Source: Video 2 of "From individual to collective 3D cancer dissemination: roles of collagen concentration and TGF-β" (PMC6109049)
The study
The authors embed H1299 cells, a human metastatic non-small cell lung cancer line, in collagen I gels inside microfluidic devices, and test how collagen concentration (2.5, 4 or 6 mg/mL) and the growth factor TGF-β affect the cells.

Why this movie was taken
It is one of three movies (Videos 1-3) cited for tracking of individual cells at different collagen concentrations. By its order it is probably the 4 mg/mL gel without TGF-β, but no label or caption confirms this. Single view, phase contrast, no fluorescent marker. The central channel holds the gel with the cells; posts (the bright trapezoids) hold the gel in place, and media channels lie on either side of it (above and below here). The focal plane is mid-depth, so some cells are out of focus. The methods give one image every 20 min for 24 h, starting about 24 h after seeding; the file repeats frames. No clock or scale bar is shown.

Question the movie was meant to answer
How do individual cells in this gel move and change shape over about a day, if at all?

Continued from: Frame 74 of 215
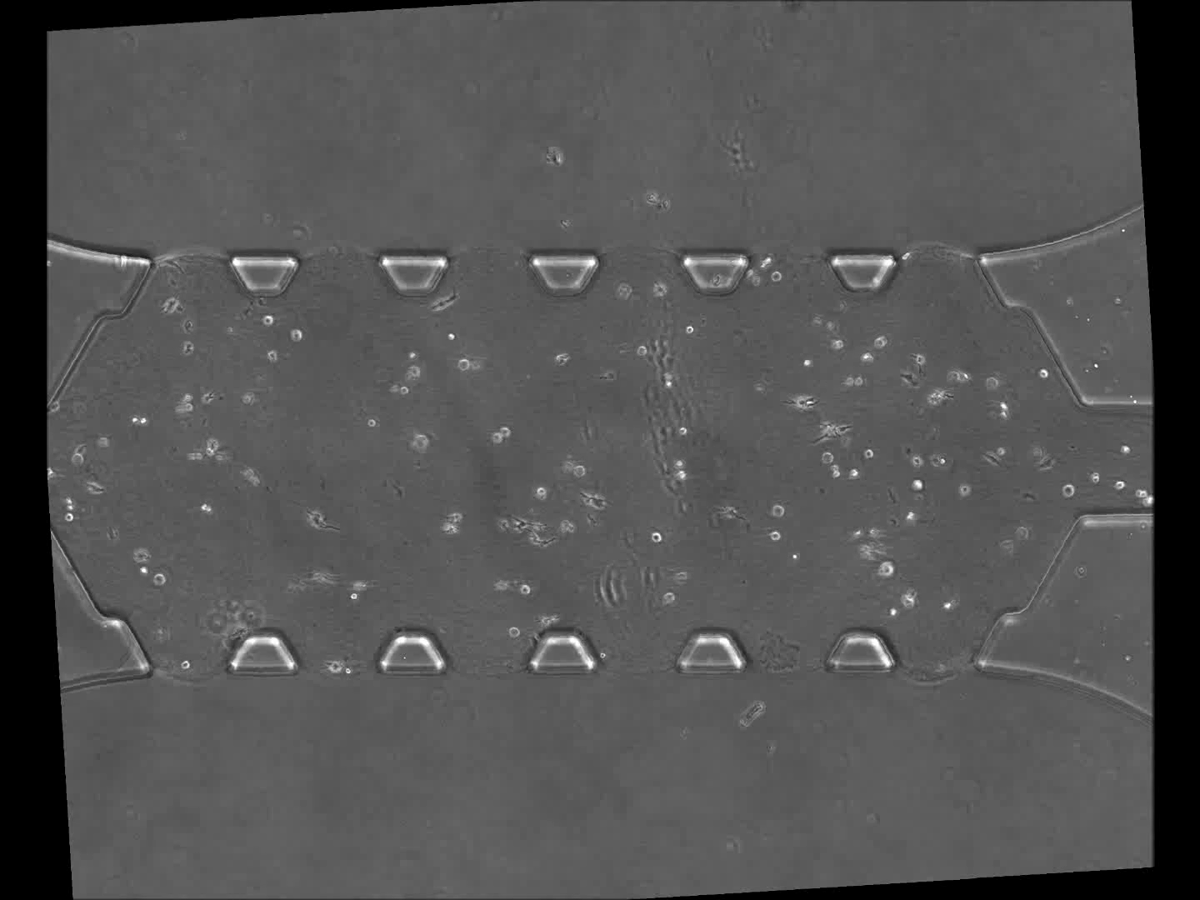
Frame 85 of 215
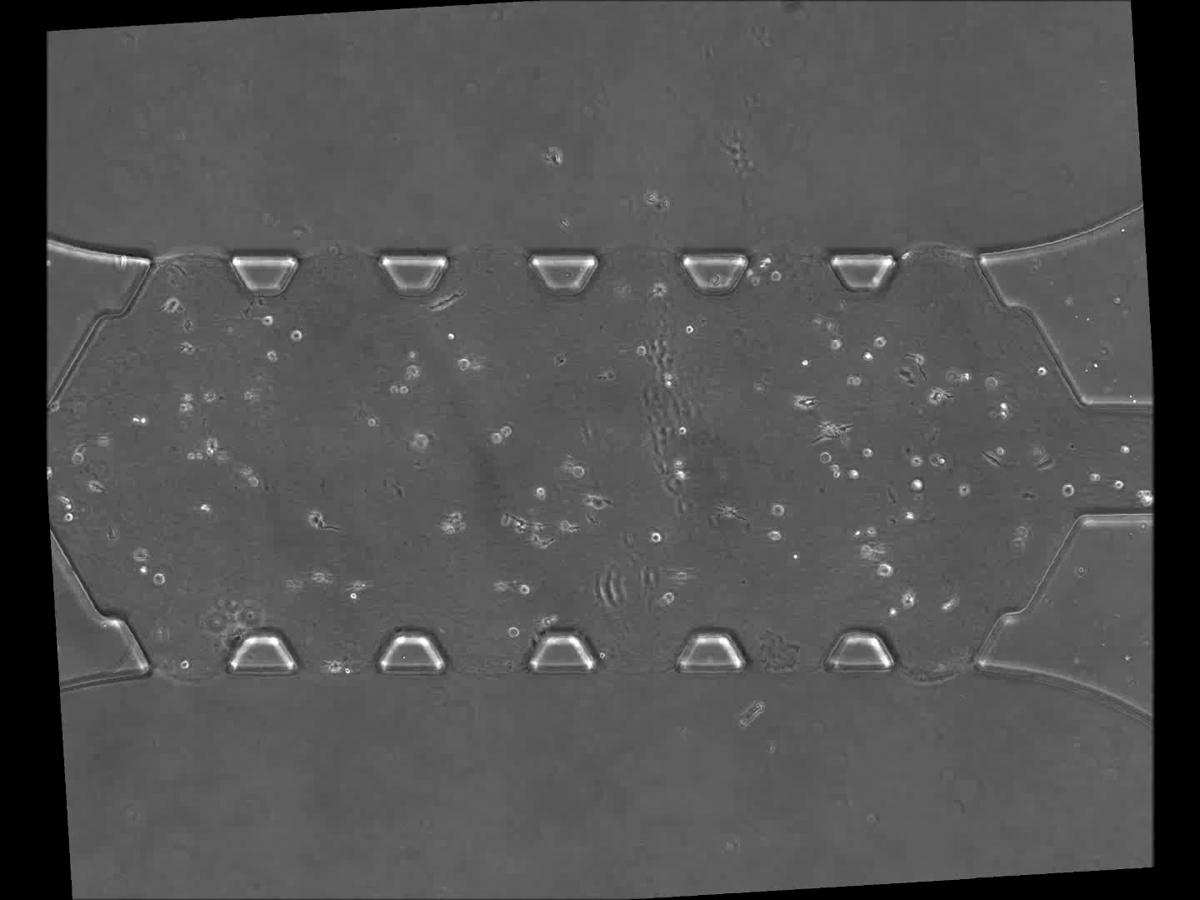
The spread cells keep trading protrusion for contraction, mostly without advancing, over two new images, or about 40 min. In the left half, the cell with one dominant process keeps it extended throughout while its body hardly moves. Persistence suggests the process is anchored to collagen, but any traction is still too weak to pull the cell body and nucleus forward, perhaps because the surrounding pores or fibres resist them.

Beneath the third upper post, the cell that had been rounding and re-extending abruptly loses its bright, irregular outline and becomes a small, dark, granular body on the same spot. Death is one reading, a drop out of the focal plane another.

Toward the right end of the gel, some cells retract, and the spindle-shaped cell draws in its left-hand arm, while a star-shaped cell close by sends out a long thin process, so the responses remain unsynchronised. A small bright cell near the lower right edge lengthens obliquely. The faint cell near the right-hand inlet moves about another width and stops against a stationary round cell.

Among the compact bodies at far left, an indistinct piece resolves into two small, touching round bodies. Division, fragmentation or a focus change could explain this. Most isolated round cells stay put.

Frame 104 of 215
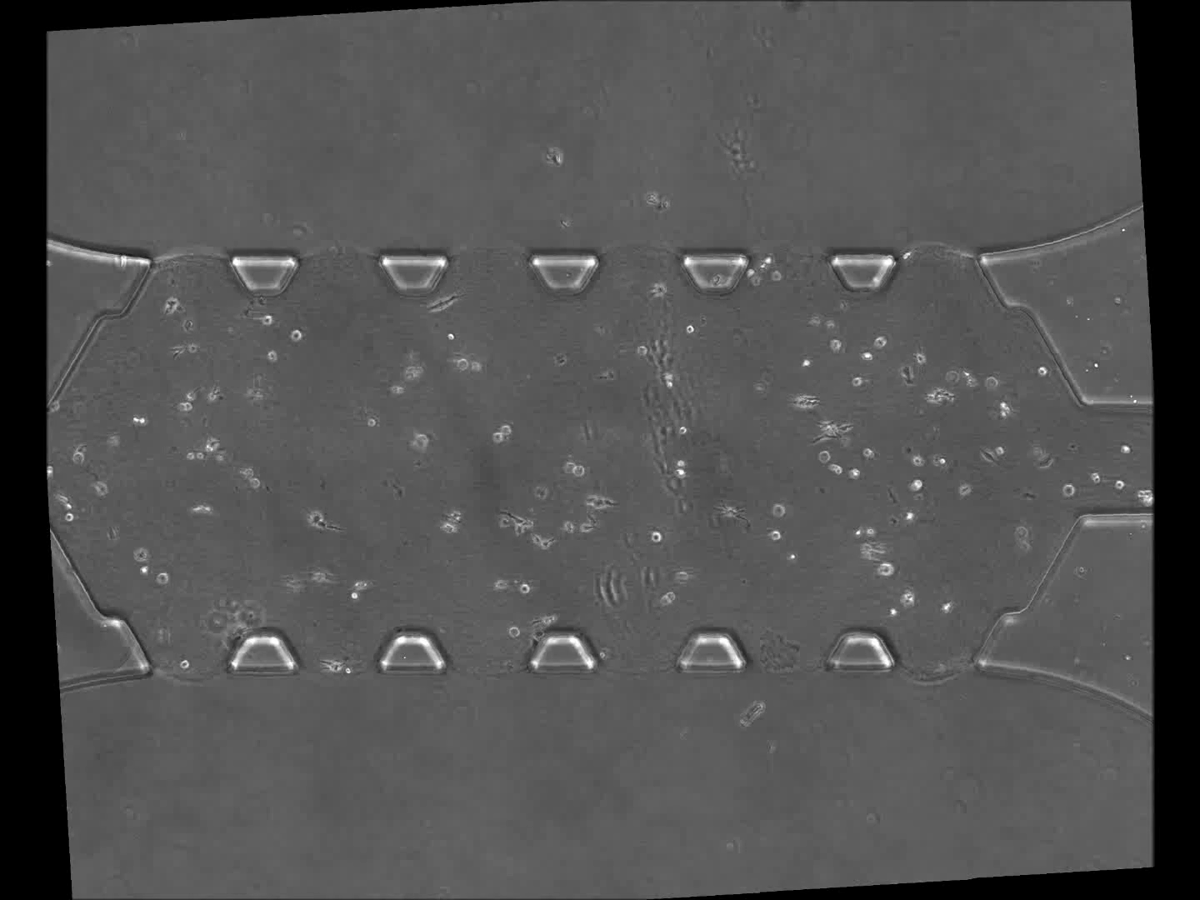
The cells keep switching between compact and elongated states, mostly without migrating, over five new images, or about 100 min. In the left half, a small, bright cell left of the one with the dominant process stretches sideways to roughly twice its length, then holds that shape around the same position. The lengthening and subsequent hold fit actin-driven extension stabilised by new collagen adhesions, and show that some compact cells remain viable. Its neighbour keeps its dominant process, again without pulling the body clear of its old site.

At far left, a rounded cell does make its protrusion count: it stretches sideways, then gathers itself almost a cell width farther into the gel, the extend-then-pull cycle expected of traction-driven crawling.

Toward the right end, a star-shaped cell becomes more elongated, while the small cell near the lower right edge loses its oblique extension and rounds up, so its polarisation was short-lived. In the middle of the gel, the compact cell at the right of the old strand resolves into two bodies that draw apart; division is likely, but a hidden neighbour could contribute.

The two small bodies at far left remain paired without visibly spreading, which does not settle division versus fragmentation. Most isolated round cells stay put.

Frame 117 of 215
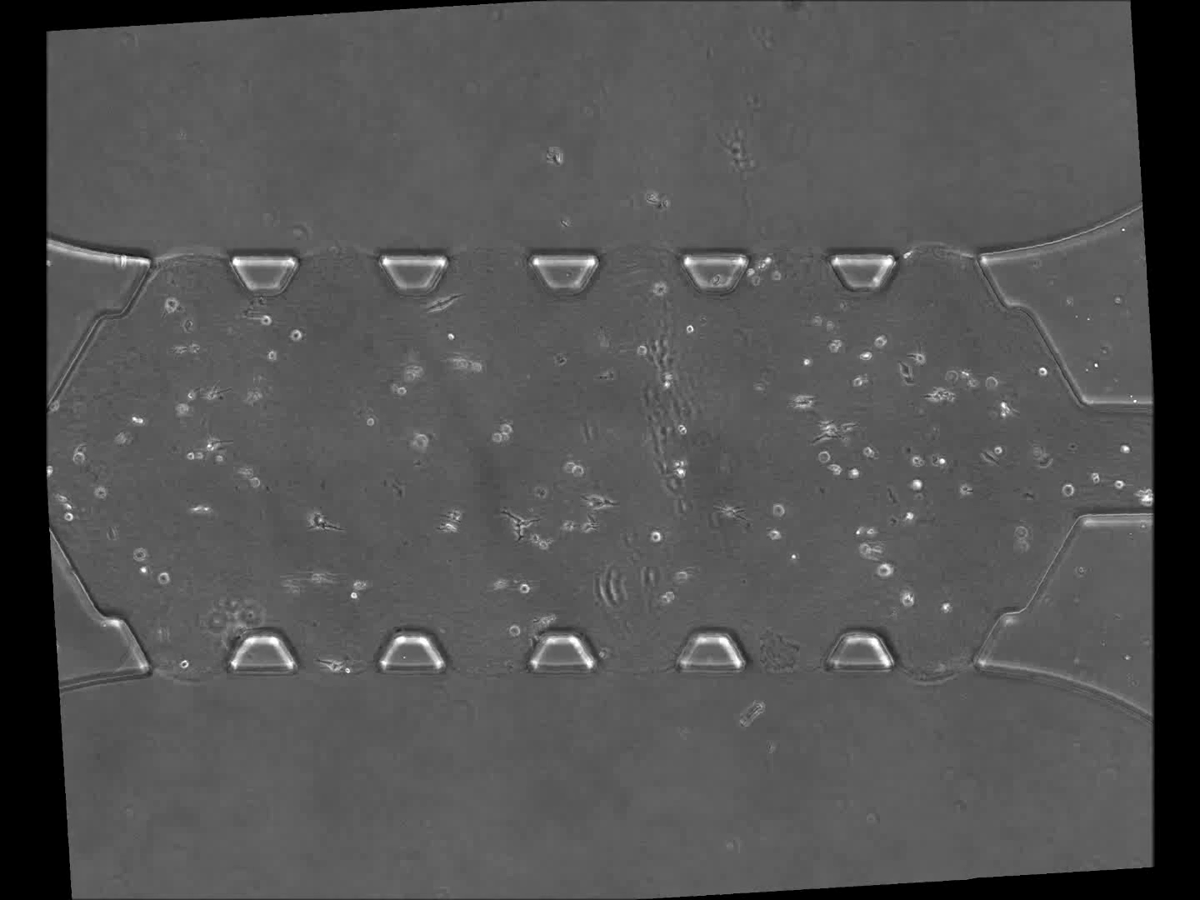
The cells keep switching between contracted and spread states around nearly fixed positions, over three new images, or about an hour. Beneath and to the right of the second upper post, two adjacent compact bodies stretch sideways into an overlapping elongated shape. They are probably re-forming adhesions and polymerising actin along fibres, and recently divided daughters respreading would look similar. In the middle of the gel, the ragged strand-like group becomes a star shape with several thick arms, so protrusion is being redirected, though overlapping cells could make up part of the star.

In the upper part of the right-hand group, a round cell develops two lobes and becomes two touching round bodies, probably another division.

Elsewhere cells contract: the star-shaped cell left of the fourth upper post draws in its processes, and an irregular cell near the upper left edge rounds up, from adhesion release or possibly mitotic entry. In the left half, the cell with the dominant process still holds it without advancing, which supports stable anchorage without productive traction.

The crawling cell at far left moves roughly half a width farther into the gel. A small bright body near the lower right edge breaks into faint specks and is gone, perhaps by lysis, perhaps by leaving focus.

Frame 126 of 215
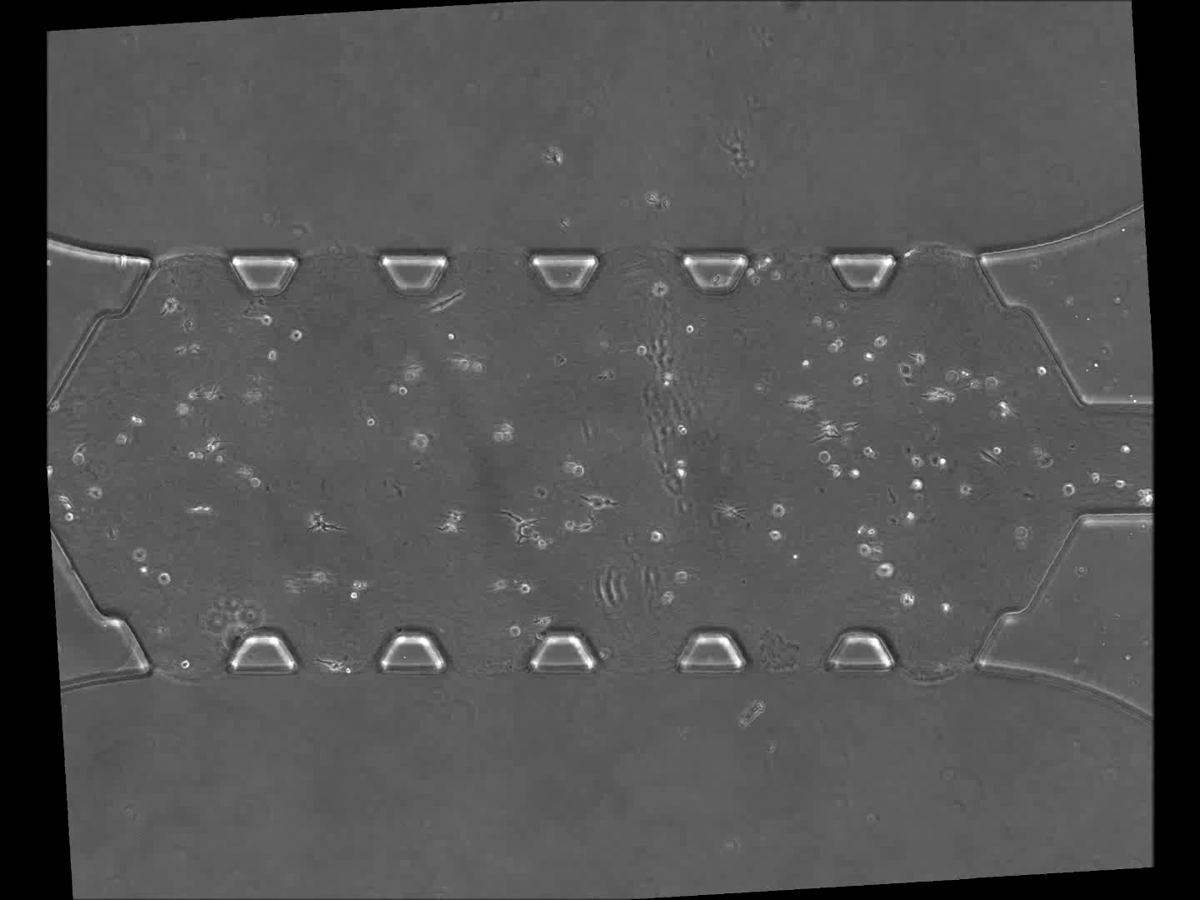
Some cells regain protrusions after rounding while others round up, with little net travel, over two new images, or about 40 min. Near the upper left edge, the cell that had rounded up becomes irregular again with short processes, and no daughter is visible beside it. Its rounding was therefore more likely a reversible contraction than mitosis. Below the fifth upper post, by contrast, the upper of two dark elongated bodies becomes a smooth ring, which fits adhesion release or mitotic entry.

At far left, the crawling cell stops where it had arrived and smooths its outline, while the rounded cell beneath it roughens and shifts about half a width outward, probably as new actin-driven protrusions contact nearby fibres.

In the middle of the gel, the star-shaped group reaches farther with its left arm while its centre stays put. The cell beside the second upper post looks narrower and straighter along its axis, consistent with continued bipolar polarity. At the gel edge beside the fifth upper post, a compact bright cell begins to draw out a point along the interface.

Below the second upper post, the stretched pair shortens again, so its spreading was brief. In the left half, the cell with the dominant process stays anchored without advancing. The faint traveller near the right-hand inlet fades beside the cell it had joined.

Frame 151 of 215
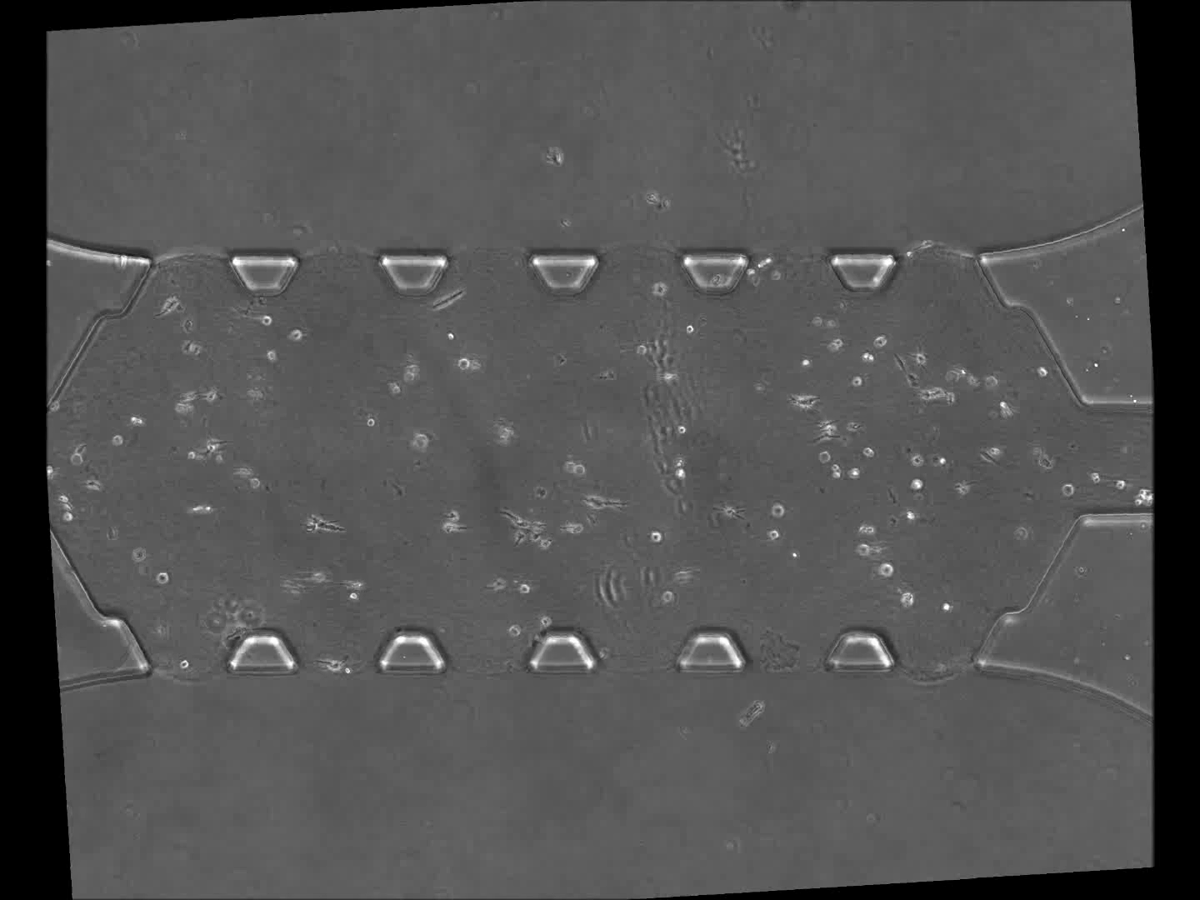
The cells still polarise and contract in place over six new images, or about two hours, and at least one of them probably divides. Below the fifth upper post, the rounded body stays round for about 20 min more, shows two lobes, then resolves into separate elongated bodies, the upper one a long oblique spindle. Rounding, splitting and respreading in this order fit mitosis, though there is no nuclear marker to confirm it. Near the centre a round body beside the lower posts spreads thin processes, and between the second and third upper posts clustered round bodies become one ragged shape, so a compact shape need not mean a dying cell.

At the gel edge, the cell beside the fifth upper post moves about a cell width along the interface, away from the post, trailing a thin tether to a bright body that stays behind.

The anchored cell in the left half thickens along its dominant process until the process looks like a second, elongated body, while the original body keeps its site. The irregular cell near the upper left edge also lengthens.

The pair beneath the second upper post rounds into two separate bodies, so its stretching was reversible. At far left, a cell resolves into two touching bodies, then roughens again; division or reversible contraction could explain this. A small bright body at lower left vanishes late, perhaps by leaving focus.

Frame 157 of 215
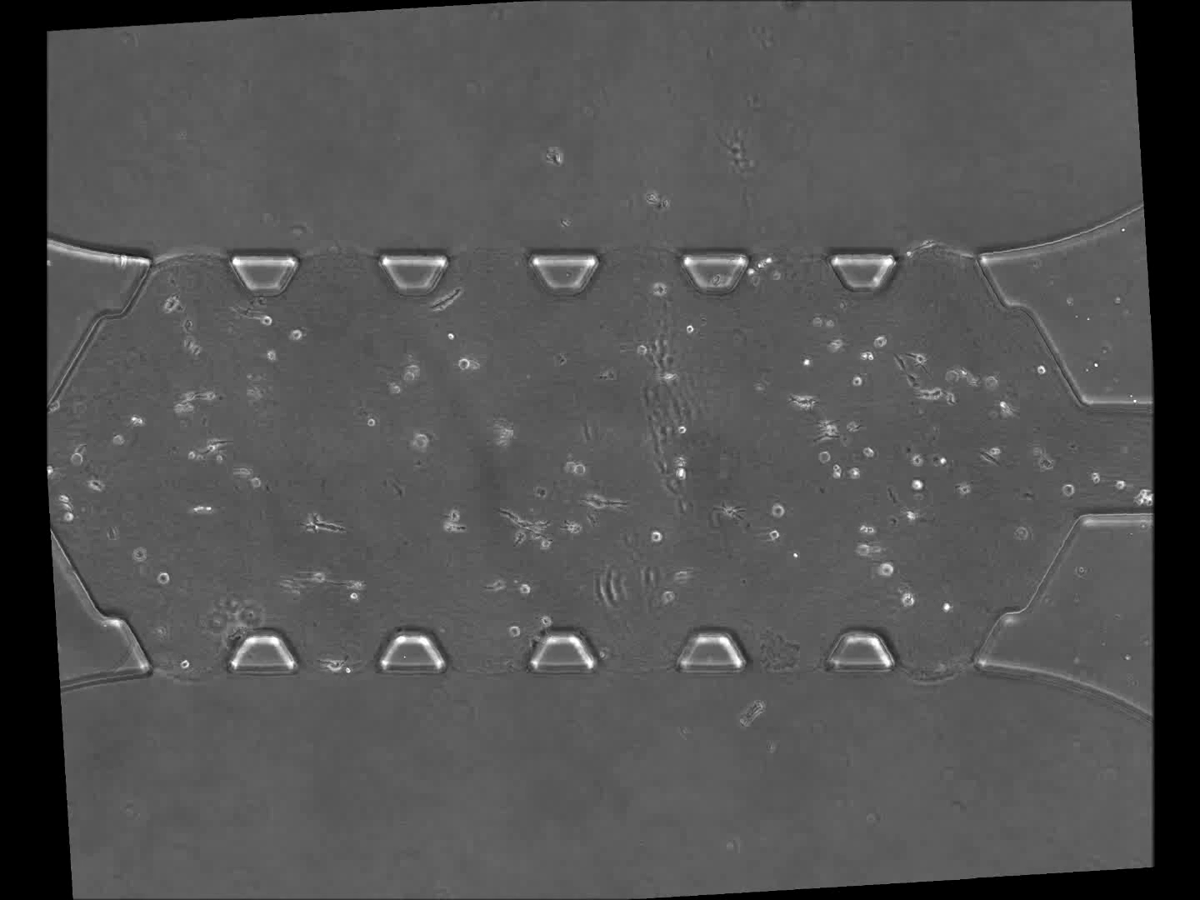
The cells mostly hold position over this short interval, one new image or about 20 min, while a few adjust their grip on the collagen. In the left half, the anchored cell keeps its body site, and the thickened process beside it holds its length, so there is still no clear advance. Nearby cells with thin processes also hold nearly the same shape, so their adhesions are probably stable on this timescale. The tethered cell at the gel edge beside the fifth upper post barely moves.

Contraction is clearer elsewhere. Near the upper left edge, the recently lengthened cell draws in to a rounder body, repeating its earlier reversible cycle. Toward the lower part of the right-hand group, a small star-shaped cell loses most of its visible processes and becomes compact, probably through adhesion release, although a focus change could contribute. The oblique spindle below the fifth upper post stays extended and now appears joined to its neighbour in a forked shape, perhaps by new protrusions or simple overlap. Most round cells remain in place.

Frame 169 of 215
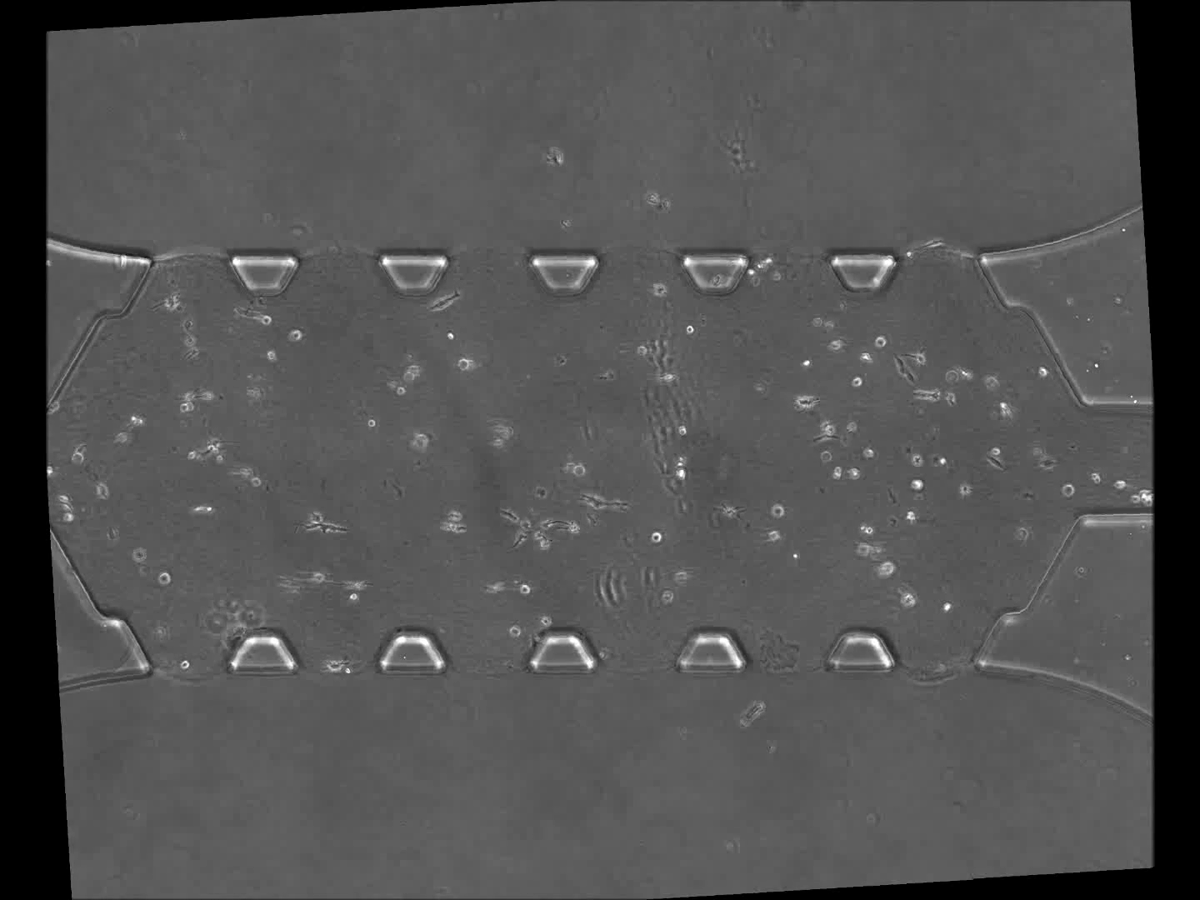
The cells keep exchanging rounded and extended states around fixed sites, over three new images, or about an hour. In the left half, what had looked like one anchored cell now reads as two: a round body keeps the old site, and an elongated body lies along the former process beside it. A hidden neighbour may have come into view, or the cell may have divided without obvious rounding; in other collagen work some cancer cells stay elongated through mitosis [PMC4872764].

Near the upper left edge, the rounded cell puts out short processes again without an obvious daughter, so it has resumed its reversible cycle. In the middle of the gel, a compact cell at the right of the star-shaped group stretches sideways toward it, probably by actin-driven extension along a fibre; contact and overlap look alike here.

In the right-hand group, the oblique spindle stays beside its neighbour and thickens slightly, so the forked association persists without moving the pair. Below and to its left, a small star-shaped cell keeps its processes for most of the interval and then rounds up late, consistent with adhesion release or mitotic entry. The tethered cell at the gel edge slides about half a width farther from the fifth upper post. Most isolated round cells stay put.

